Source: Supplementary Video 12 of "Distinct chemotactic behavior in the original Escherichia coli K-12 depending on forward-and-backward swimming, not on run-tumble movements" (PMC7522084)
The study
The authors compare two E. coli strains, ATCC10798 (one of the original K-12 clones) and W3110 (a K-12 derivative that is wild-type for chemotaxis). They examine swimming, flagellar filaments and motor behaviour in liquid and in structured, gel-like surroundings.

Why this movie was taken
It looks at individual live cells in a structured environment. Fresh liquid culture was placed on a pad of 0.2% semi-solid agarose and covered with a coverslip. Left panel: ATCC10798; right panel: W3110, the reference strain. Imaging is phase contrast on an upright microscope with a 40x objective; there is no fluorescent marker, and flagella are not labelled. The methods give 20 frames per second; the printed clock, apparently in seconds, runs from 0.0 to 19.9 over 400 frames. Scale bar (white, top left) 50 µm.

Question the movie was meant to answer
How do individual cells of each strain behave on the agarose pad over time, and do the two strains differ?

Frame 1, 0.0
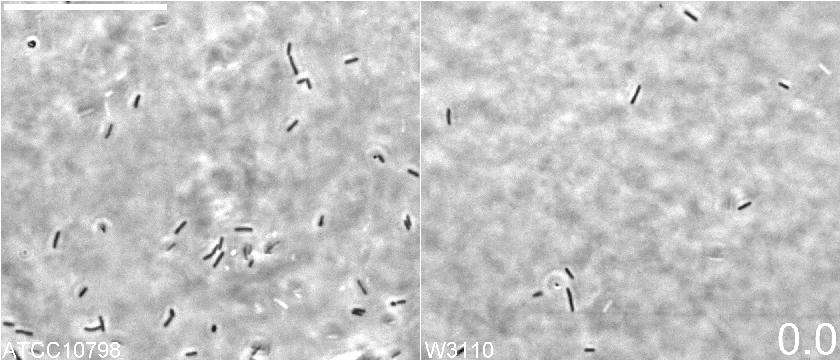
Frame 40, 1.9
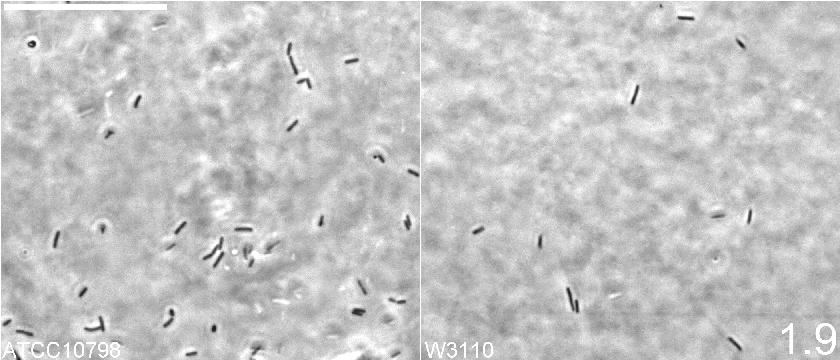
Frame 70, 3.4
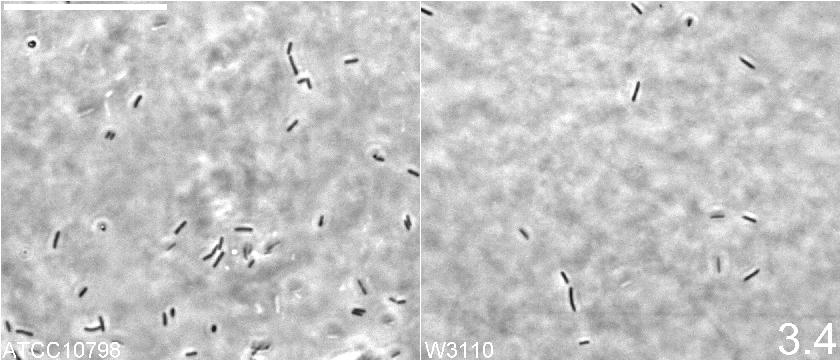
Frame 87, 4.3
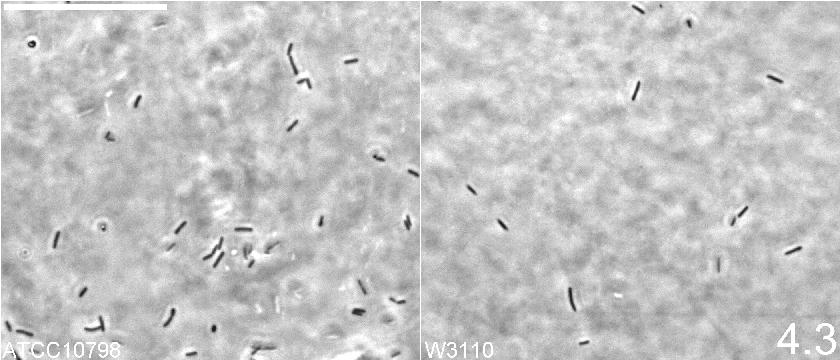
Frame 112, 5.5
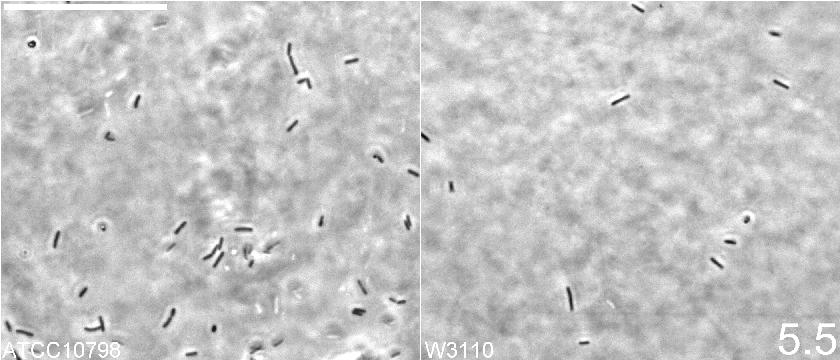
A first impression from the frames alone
Two W3110 cells of different length are held at the same spot and angle several seconds apart, and a third is held close by. Seen in sampled frames: a short rod sits here from frame 1 to 23 and leaves by frame 35. A clearly longer rod settles by about frame 112 within roughly 1 µm of that spot, at nearly the same tilt, and stays until about frame 183. Another rod is held about 5 µm away from about frame 217 to 263. The notes treat these as unrelated stops. Inference: the agarose has a fixed pocket or slot with a preferred axis, so where a cell stops depends partly on the gel and not only on motor switching. Chance overlap is possible with few cells, but matching position and angle together is less likely by chance.

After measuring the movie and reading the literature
Two bacteria stop at one gel spot
Two different swimming bacteria stopped one after the other at the same spot on a soft gel pad, with their ends briefly about a third of a micrometre apart, which suggests a fixed obstacle there, but one pair of cells cannot prove it and shared stopping places were not clearly commoner than chance in the rest of the film.

Escherichia coli swimming on dilute agarose keep getting stuck. Do two W3110 cells that stopped at one spot, seconds apart, reveal a fixed feature of the gel? The test that would settle it, imaging the gel at that spot, cannot be run, and there is no second pad movie. The stop-map test could be run and mostly came out against a general effect.

The coincidence itself is real: two of 17 cells that stopped, at one site. A short cell (about 3.9 µm) rests near the upper right until frame 23 and swims off up-left. A long cell (about 6.1 µm), in view elsewhere at that time, arrives about frame 80-87 and stays to about frame 200. Centres come within 0.8 µm. In one of four time windows the lower-right tips agree to about 0.3 µm; in the other three they differ by 1.6-2.0 µm. The matching tilt holds for a third of the long cell's stay. A third cell, at least 3.4 µm away, lies at about 101 degrees. So no slot sets the body axis.

A blocked place fits what happens there. All four cells held within about 5 µm leave up or up-left, though entry was seen for only two. Over the movie 20 of 32 stops end on the side of entry; one cell gives ten of the 32, but averaged by cell the excess remains (8 of 13 cells with a majority). In Ficoll, without gel, it was 2 of 7.

As a rule for the pad, the case is weak. Stops of different cells cluster only marginally against shifted tracks and not against stops scattered along the cells' own paths. Counting each cell pair once, shared stops number 2 against 1.2 expected. The fraction of visitors that stop is raised, 2 of 8, mainly because few cells cross stop sites at all. Without the two cells in question no positional excess remains. They also met at their second shared spot, so that stop is not independent.

I infer an ordinary obstruction at this one site (about 55%); chance on shared routes and a sticky patch are the rivals. Gel as the cause is untested. The paper reports sticking and 180-degree escape without a stop map. E. coli collecting in the same dead ends of a made porous device is published, as is backing out of dead ends in agar by P. putida. What is left is one pair of cells on agarose: a new case of a known kind, of low interest.

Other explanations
1. Chance on shared routes (about 30%). For: shared-stop number not above along-path null; one pair carries the effect; site chosen after looking. Against: same pair shares two sites, rigid-shift p 0.014, but along-path p 0.08, and the cells met at A at frame 50, so A is not independent.
2. Sticky patch of glass or pad surface (about 15%). For: would also recur; one cell stays attached at (147,298) all film. Against: rocking with a shifting tip and exit on the entry side suit blockage better. Not excluded.
3. Contact or flow between cells. For: the long cell leaves A as the short one arrives; a fourth cell stops beside the long cell near B. Against at B: over 2 s between the two cells.
4. One and the same cell: excluded for the first two, both in view together with different lengths.
5. Drift or repeated frames: rejected; no identical successive frames, and the attached cell stays in place.
6. Slot fixing angle: against; the long cell sweeps about 50 deg and the third lies at 101 deg.

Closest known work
Nearest: PMC13092526 (opened by keyword): E. coli of tuned length in microfluidic porous devices; density maps show long cells clustering at dead ends and concave surfaces, and many cells were timed in four chosen concave places. Same: E. coli, fixed geometry, many cells trapped at the same places. Differs: made device with visible walls; here an unimaged gel and two cells.
PMC12205082 (opened by keyword): P. putida in 0.25% agar; trapping, dead ends and cavities left by the entry route, 180-degree peak. Differs: species; no same-site comparison in the passages read.
PMC6502825 (opened by keyword): E. coli hopping and trapped in about 1 µm regions for up to about 40 s, at tight or tortuous spots in packed hydrogel. Differs: no site re-use in the passages read.
PMC13188907 (opened by keyword): P. aeruginosa trapped in soft-agar pores. Differs: species; no site re-use in the passages read.
PMC7326100 (abstract only): E. coli in swarms back out of jams.
Left as new: one pair of W3110 cells using one spot on an agarose pad.

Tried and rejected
Same cell: rejected. Fixed body axis: rejected. Drift, repeated frames: rejected. Movie-wide clustering of stops: not established. A check counted visits in both directions, so one pair several times; its small p values are replaced by the unique-pair count of a check. Shared corridors: different cells only slightly more parallel than in shifted tracks (p 0.03-0.11) and the left side has an overall directional bias, so not claimed. Background feature at B: none recognised by eye. ATCC10798: 0 of 42 tracks moved over 8 µm, so no re-use test. Ficoll: fewer stops (16; 189 of 2249 mobile-track frames against 55; 1294 of 3617) but not matched in field size or density. No correction for the many radii and statistics tried.

